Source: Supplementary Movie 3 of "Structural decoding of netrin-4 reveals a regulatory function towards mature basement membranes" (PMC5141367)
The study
Netrin-4 is a secreted protein related to the laminins, which are major components of basement membranes. The authors study its structure and binding partners, and test what it does to laminin-containing matrices and to cells grown on them, including blood vessel cells.

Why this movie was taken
It belongs to a tube formation assay. Human dermal microvascular endothelial cells (HDMECs) were seeded on Matrigel, a laminin-rich gel, with PDGF and VEGF (10 ng/ml each). This culture received 1 µM Net4-ΔC, netrin-4 without its C-terminal domain, after seeding; a companion movie shows untreated cells. One panel, greyscale transmitted light, with no fluorescent marker. The caption gives 14 h in total; with 144 frames that is about 6 min per frame if evenly spaced (the interval is not stated). No clock is printed. The scale bar at lower right is hard to read, possibly 0.1 mm.

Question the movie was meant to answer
How do the shape, position and arrangement of the endothelial cells on Matrigel change, if at all, over 14 h with netrin-4 present?

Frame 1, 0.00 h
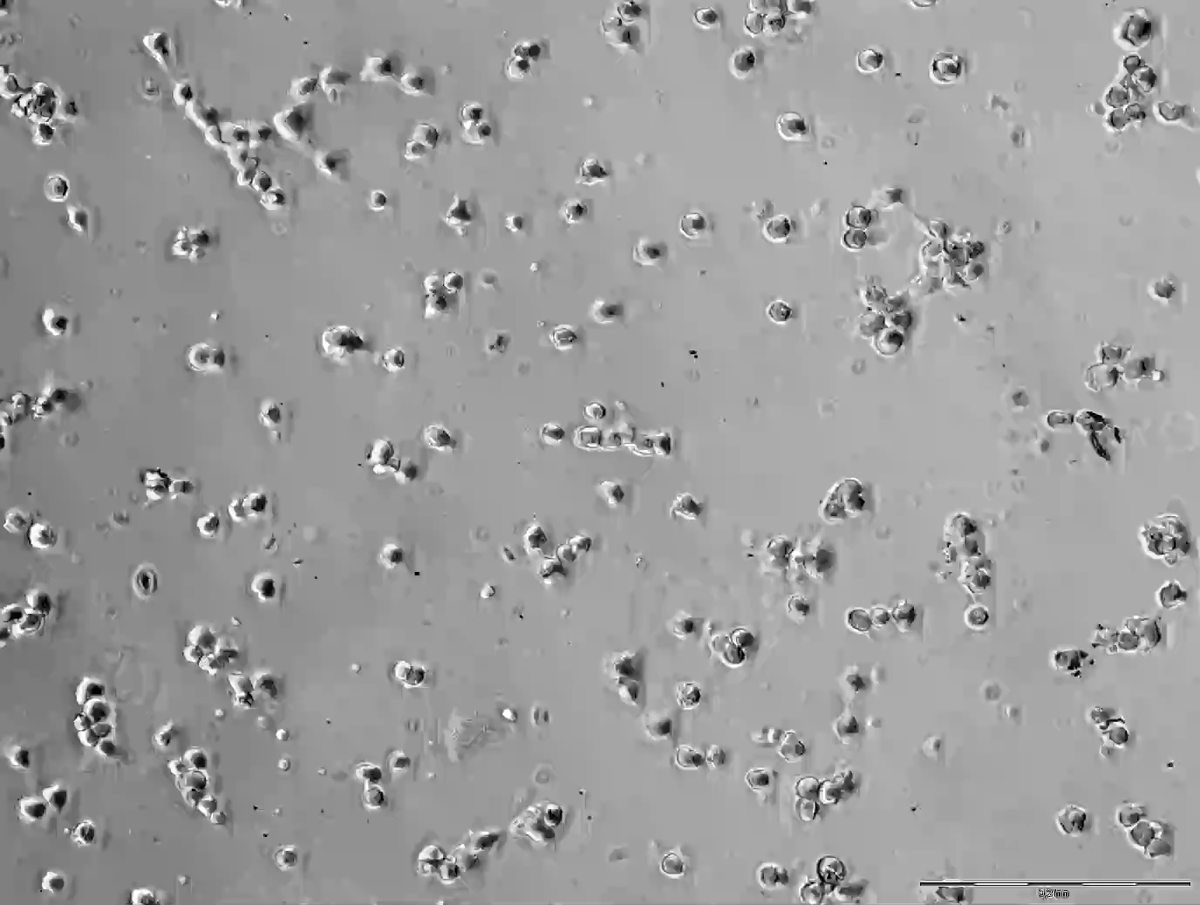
The system is a population of human microvascular endothelial cells on Matrigel, a basement-membrane gel rich in laminin, with collagen IV and nidogen. In other tube assays, such cells grip laminin through integrins, spread, and pull on the gel with actomyosin. They then migrate toward one another and join into cords enclosing cell-free spaces, usually within hours; PDGF and VEGF are supplied here to promote survival and motility. Laminins link to each other through their N-terminal domains, and netrin-4 carries a related domain that binds laminin. Net4-ΔC could therefore loosen the network the cells pull on, or act on the cells through receptors; the movie tests whether cord assembly still proceeds.

At this point the cells are mostly unspread: the majority are round and bright-rimmed, lying singly or in clumps of two to about ten, which suggests weak or early adhesion. Some have begun to organise. Near the upper left, tapered cells join in a branched chain, and right of centre thin strands bridge two clumps, so adhesion and cell-cell contact are possible here. No continuous network exists. Because the protein was added after seeding, these contacts may predate its action, and one frame cannot show whether they are growing or retracting.

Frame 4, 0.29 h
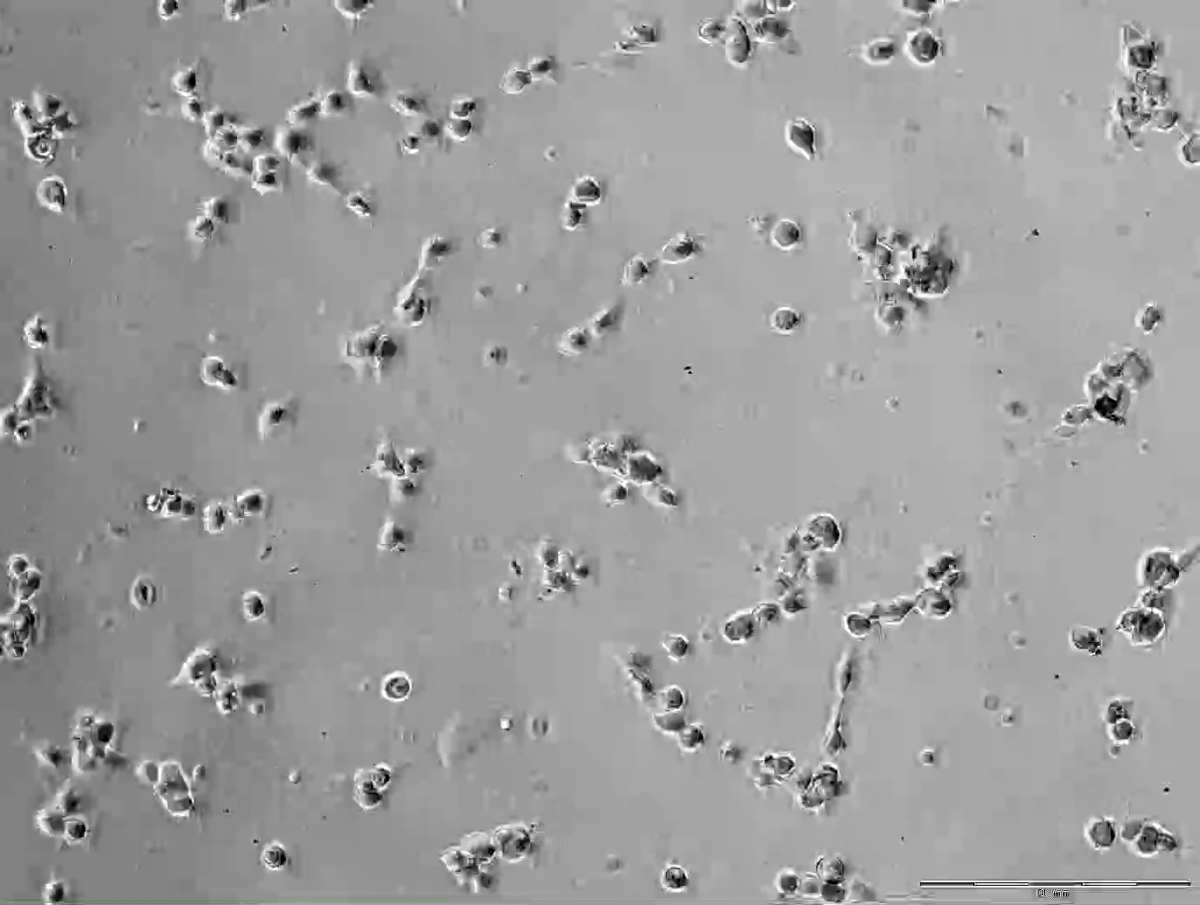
The endothelial cells are gathering into aggregates and short cords, so adhesion and contractility are working with Net4-ΔC present. Right of centre, the clumps that shared thin strands draw together step by step into one compact cluster, so those strands were shortening bridges, probably under actomyosin tension. Lower down, a row of three cells stretches and joins the neighbouring clump, while two separate round cells next to it become a spindle-shaped link. The branched chain near the upper left also gains neighbours at its free end.

Cells approach one another by roughly one to two diameters in about 18 min, brisk for endothelial crawling. Tension through cell contacts or the compliant gel may therefore add to migration, unless the true frame interval is longer. Some singles taper, showing polarisation, but others stay round and nearly stationary, perhaps because they lack close neighbours or firm adhesion. Net4-ΔC does not block early assembly here. In the companion untreated movie, cells also line up in rows by this time, but more of them are already flattened on the gel.

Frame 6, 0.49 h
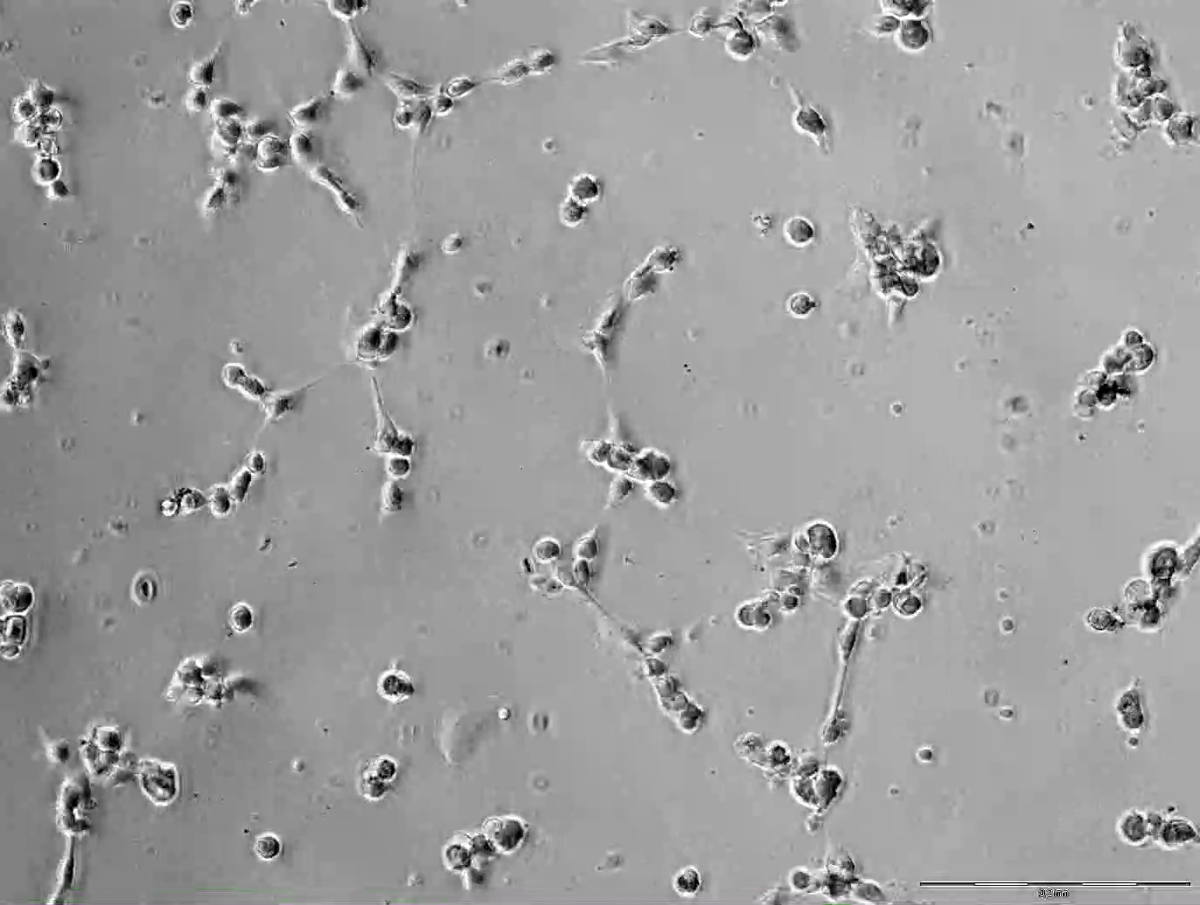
The endothelial cells have moved from joining near neighbours to linking separate groups, by sending thin processes across bare gel. On the left, a compact cell becomes a spindle whose fine process reaches the nearest clump; one frame later its group also meets the row of cells below. In the centre, two cell pairs merge into a curved chain that then connects by a thin strand to the cluster beneath, and below that another cluster bridges to a diagonal chain. These gaps of about two to three cell diameters are crossed within one or two frames, before the groups themselves close in. That order suggests actin-driven protrusion finds the neighbour first, with contraction following; some strands could instead be gel fibres pulled taut, or fine extensions revealed by sharper focus.

Toward the right, a clump absorbs a single cell, withdraws its tapered end and rounds up, so contraction without a distant partner yields an aggregate. Several isolated cells remain round. Net4-ΔC is not preventing early network formation.

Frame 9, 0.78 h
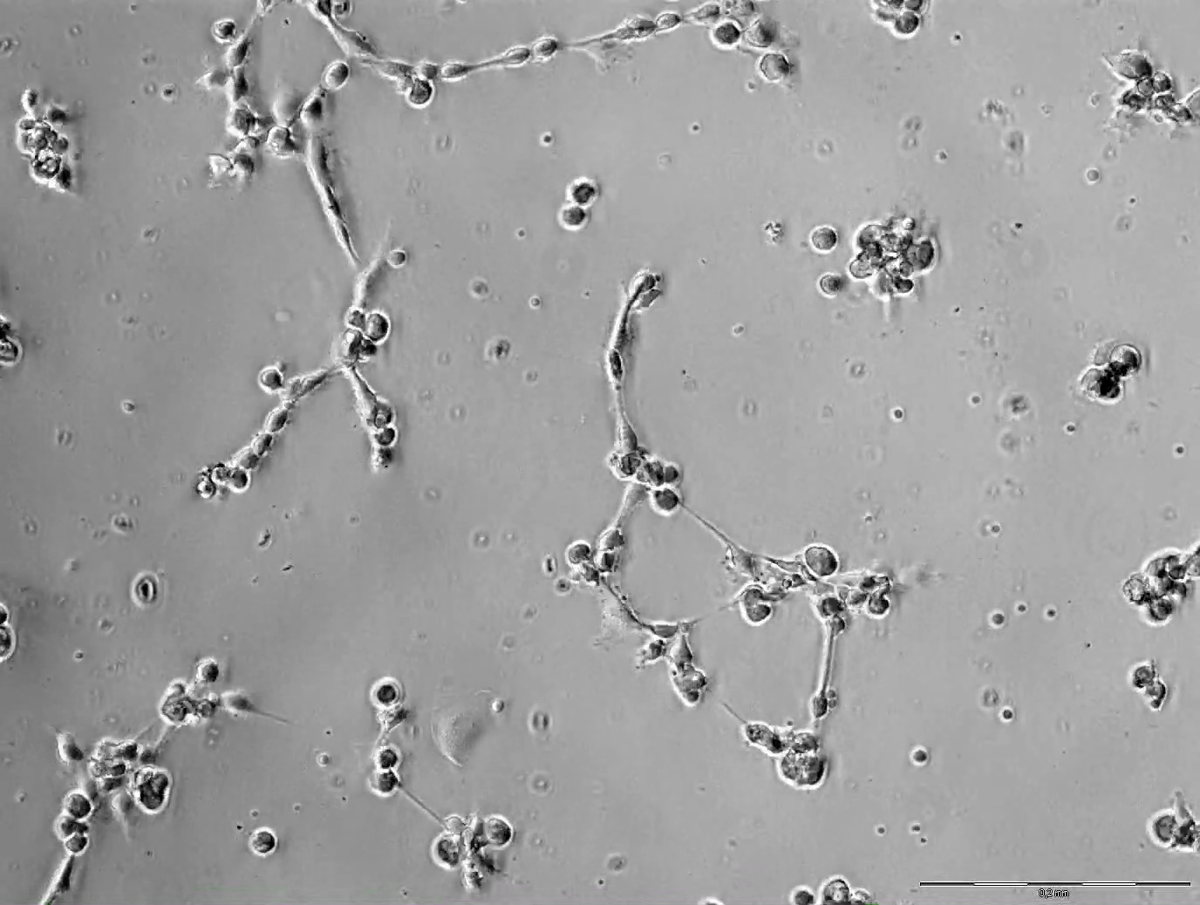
The endothelial cells are turning separate chains into a network, including a first closed mesh. In the centre, the curved chain and the groups below it become continuous. A process from the clump to their right first points into bare gel, then reaches the central cluster one frame later, while a thinner strand spans the gap below, so a ring encloses cell-free gel. A process seen free before contact favours protrusion over pre-existing gel fibres here.

Links are also selected. On the left, the long thin strand to the upper chain disappears as a neighbouring chain elongates and meets the same cluster, whose arms straighten and draw in. Tension has probably shifted to the sturdier multicellular link. Along the top, a gap closes into a taut cord and a tapered single cell joins its end.

Toward the right, clumps stay compact and a few singles round, with no partner engaged. With Net4-ΔC present, network assembly continues; how stable it is remains unknown.

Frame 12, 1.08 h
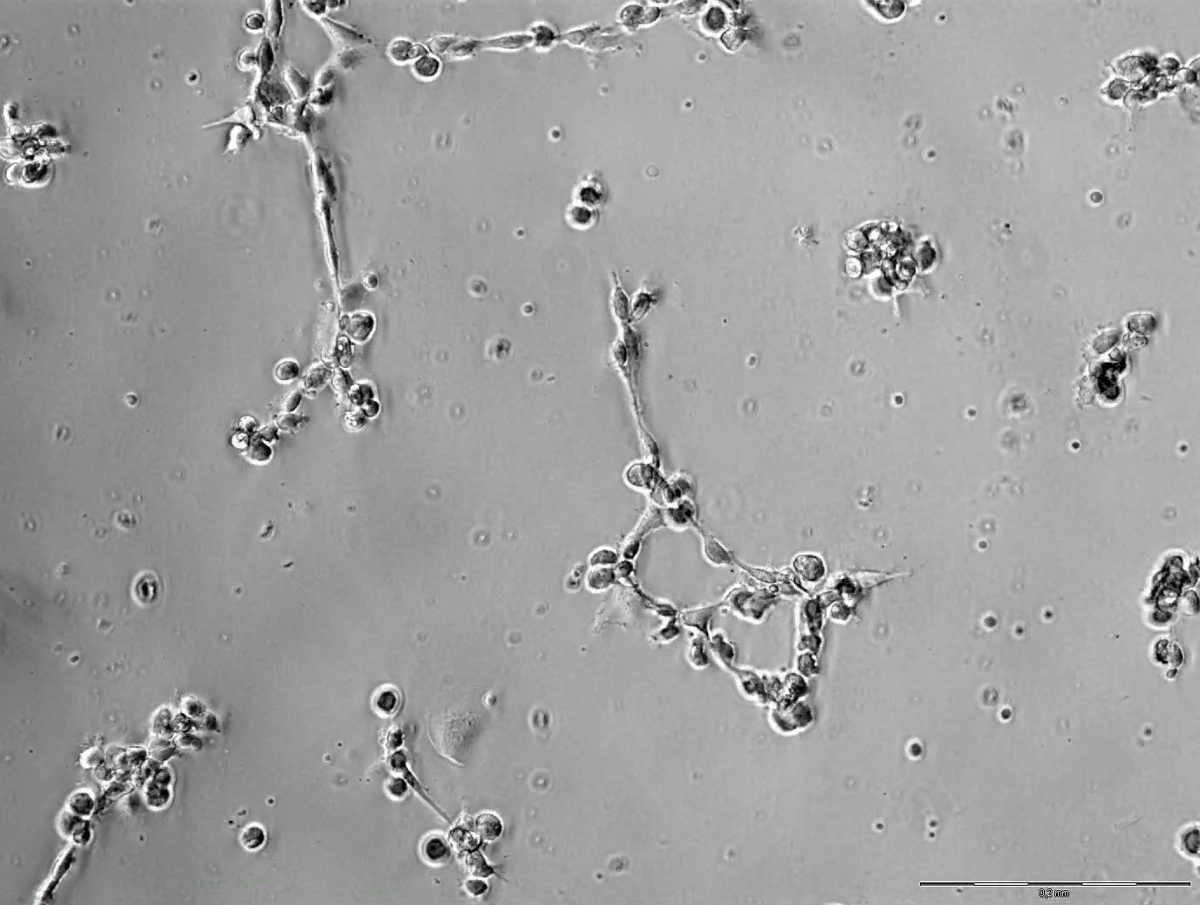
The endothelial network is now contracting as well as linking, and it loses a connection. In the centre, a process from the lowest cluster ends free in bare gel, then meets the diagonal chain one frame later. Once the right arm also joins that cluster, a second mesh closes beside the first. Over the next frames its arms shorten and thicken with cells as the bottom cluster is drawn upward, and the first mesh narrows too. Actomyosin tension carried through cell-cell contacts probably drives this, with cells sliding along the cords perhaps contributing.

Along the top, the cord thins at its left end and then parts, leaving rounded cells at its free end: pull has probably exceeded adhesion there. On the left, the two arms below the long chain shorten toward their junction. The large clump right of centre absorbs two single cells, and the lower-left group withdraws an unpartnered process and compacts.

With Net4-ΔC present, cells still form meshes. Untreated cells at this time are flattening as they join, and their meshes, mostly 150 µm or more across, are opening rather than closing.

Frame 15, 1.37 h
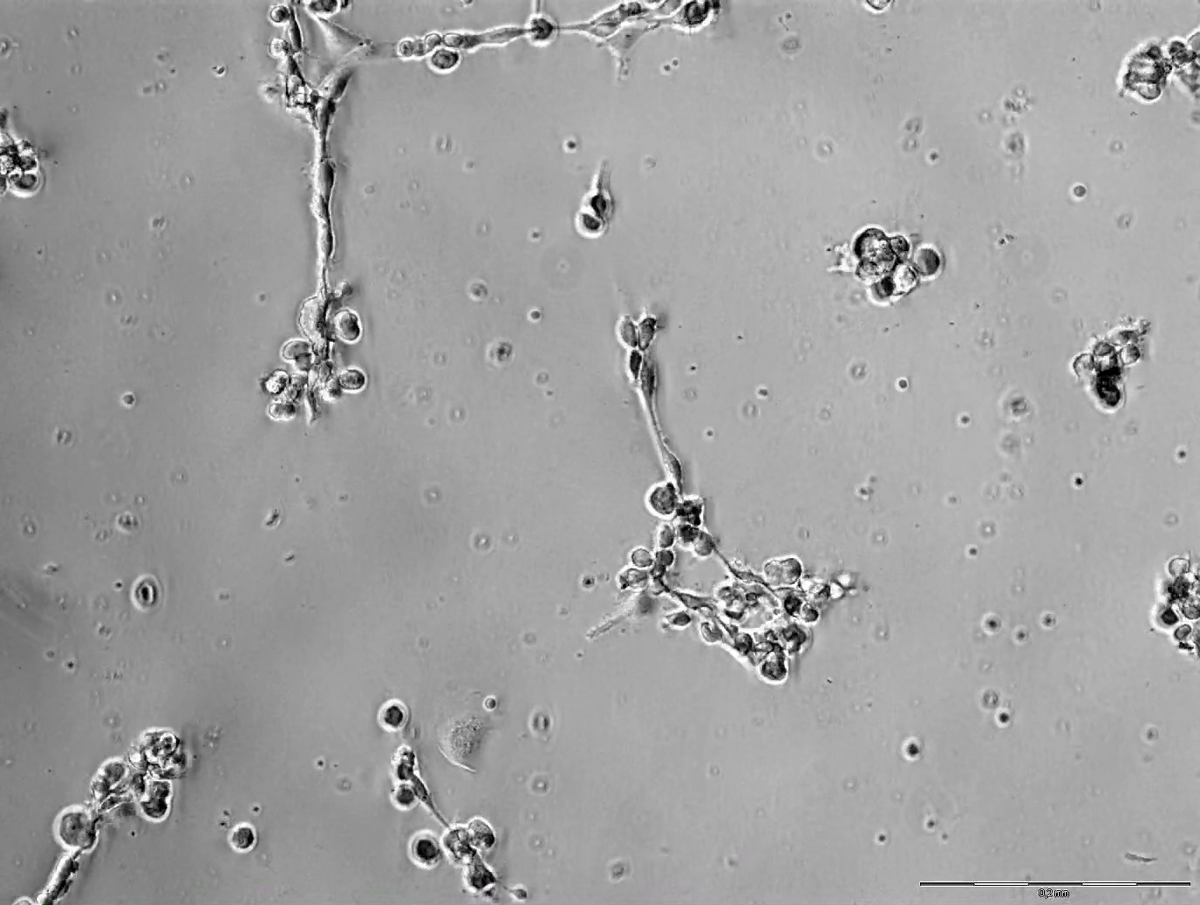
The endothelial network is contracting faster than it spreads, so its small meshes are closing. In the centre, the cells of the newer mesh crowd inward until little bare gel remains, while the older mesh shrinks to a small open triangle. The cord above is drawn down with its unanchored end, and the process on the far right withdraws. Inward actomyosin pull with no outer anchorage would explain this, though cells crawling along the arms may add to it. At the left corner, a flat cell instead elongates outward over bare gel, so protrusion continues alongside contraction.

Along the top, the cord that parted is joined again: a spread cell of the upper-left group reaches its rounded end within a frame or two, and the link thickens. Link loss here is thus reversible. The isolated pair below tapers toward this cord, perhaps sensing it. On the left, the two arms fold into one cluster.

With Net4-ΔC present, cells still contract and reconnect.

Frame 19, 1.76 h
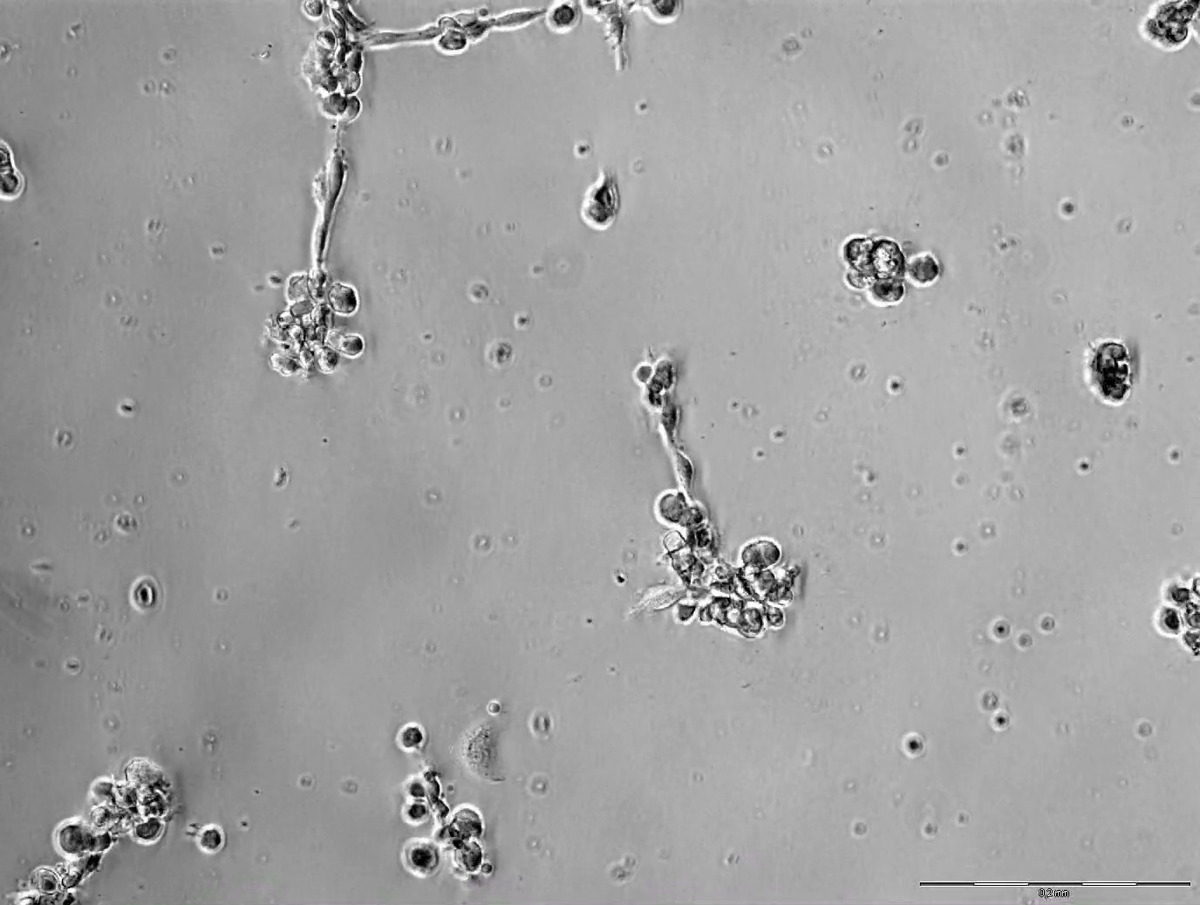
Contraction now outpaces the forming of new links, and the central endothelial network collapses into an aggregate. The newer mesh fills with cells first; the older one, an open triangle at 1.37 h, then closes as its arms shorten and cells pile up. The right arm becomes hard to follow before closure, so it may have detached. The cord above also shortens while its free-end process draws in, and the flat cell at the left corner retracts, ending its outward extension.

The upper-left junction loses its flat, spread cell and becomes a compact clump. The chain below thins to a strand beside it as the lower cluster is pulled upward, suggesting strain on that link. Clumps toward the right round up, and the isolated pair's taper shortens, weakening the idea that it was reaching for the top cord.

Actomyosin tension probably exceeds matrix anchorage. The untreated field starts with a similar area covered by cells, yet at this time its cells are flat and hold wide meshes open, so sparse seeding alone is unlikely to explain the collapse. Net4-ΔC loosening laminin could contribute; a difference between gels is not excluded.

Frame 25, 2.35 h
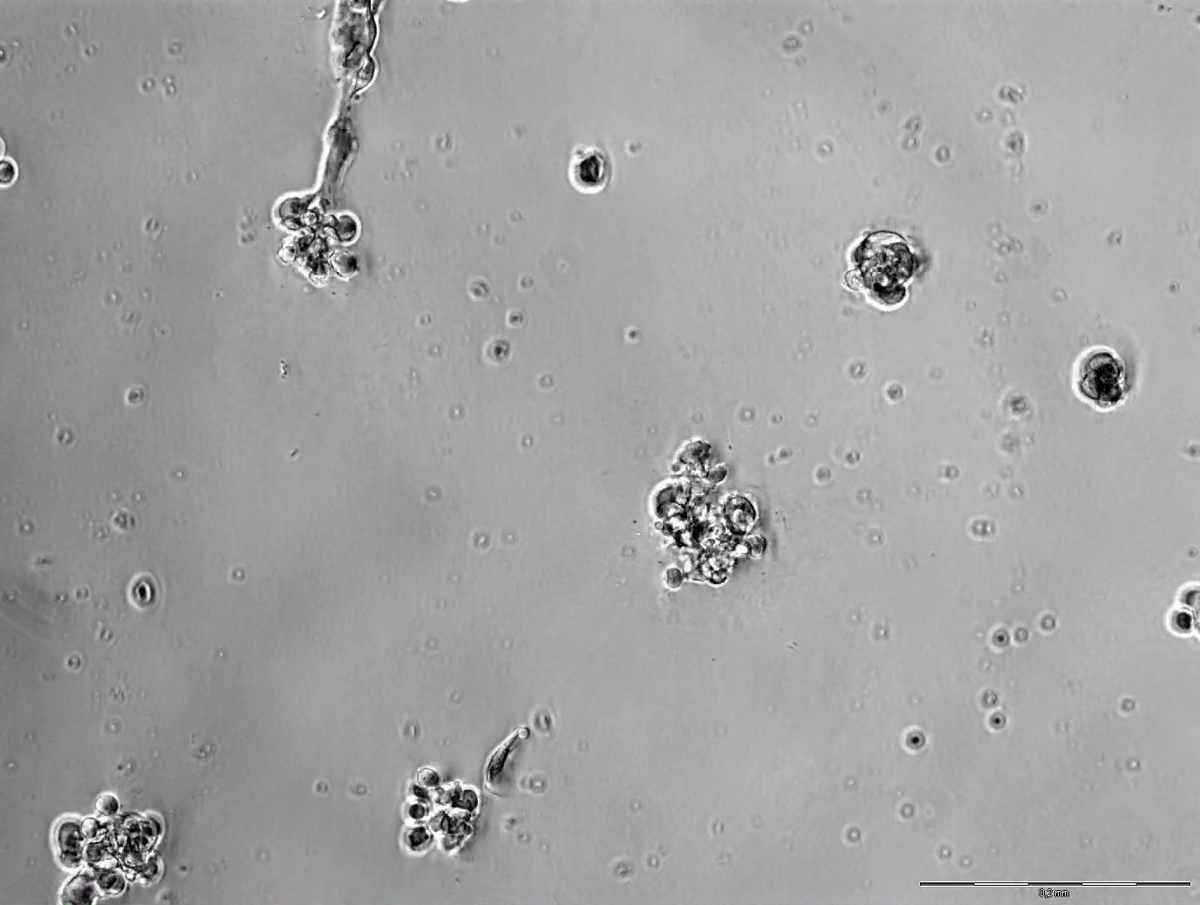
Cell-cell cohesion and contraction now dominate, and the endothelial cells are turning remaining cords into compact aggregates. In the centre, the last cord shortens steadily: its tapered cells round up and are reeled in with the terminal clump, while the main mass rises to meet them. The flat process on the mass's left side withdraws, removing a visible foothold on the gel. To the right, a clump engulfs its attached cell and takes on a smooth shared outline, resembling cadherin-driven compaction in other cell aggregates. The lower groups also gather in nearby round cells.

The upper-left chain holds: its thin strand thickens as the lower cluster is drawn upward, so the strain I noted did not break it. The top cord shifts out of view, its fate unknown. The isolated pair rounds up fully, but a flat cell near the bottom narrows into an unattached spindle, so polarisation persists.

Weak anchorage would explain this collapse. Untreated cells at the same time remain spread along taut cords in one connected network, so compaction this early is not the usual course of the assay here, although one field of each cannot prove that Net4-ΔC causes it.

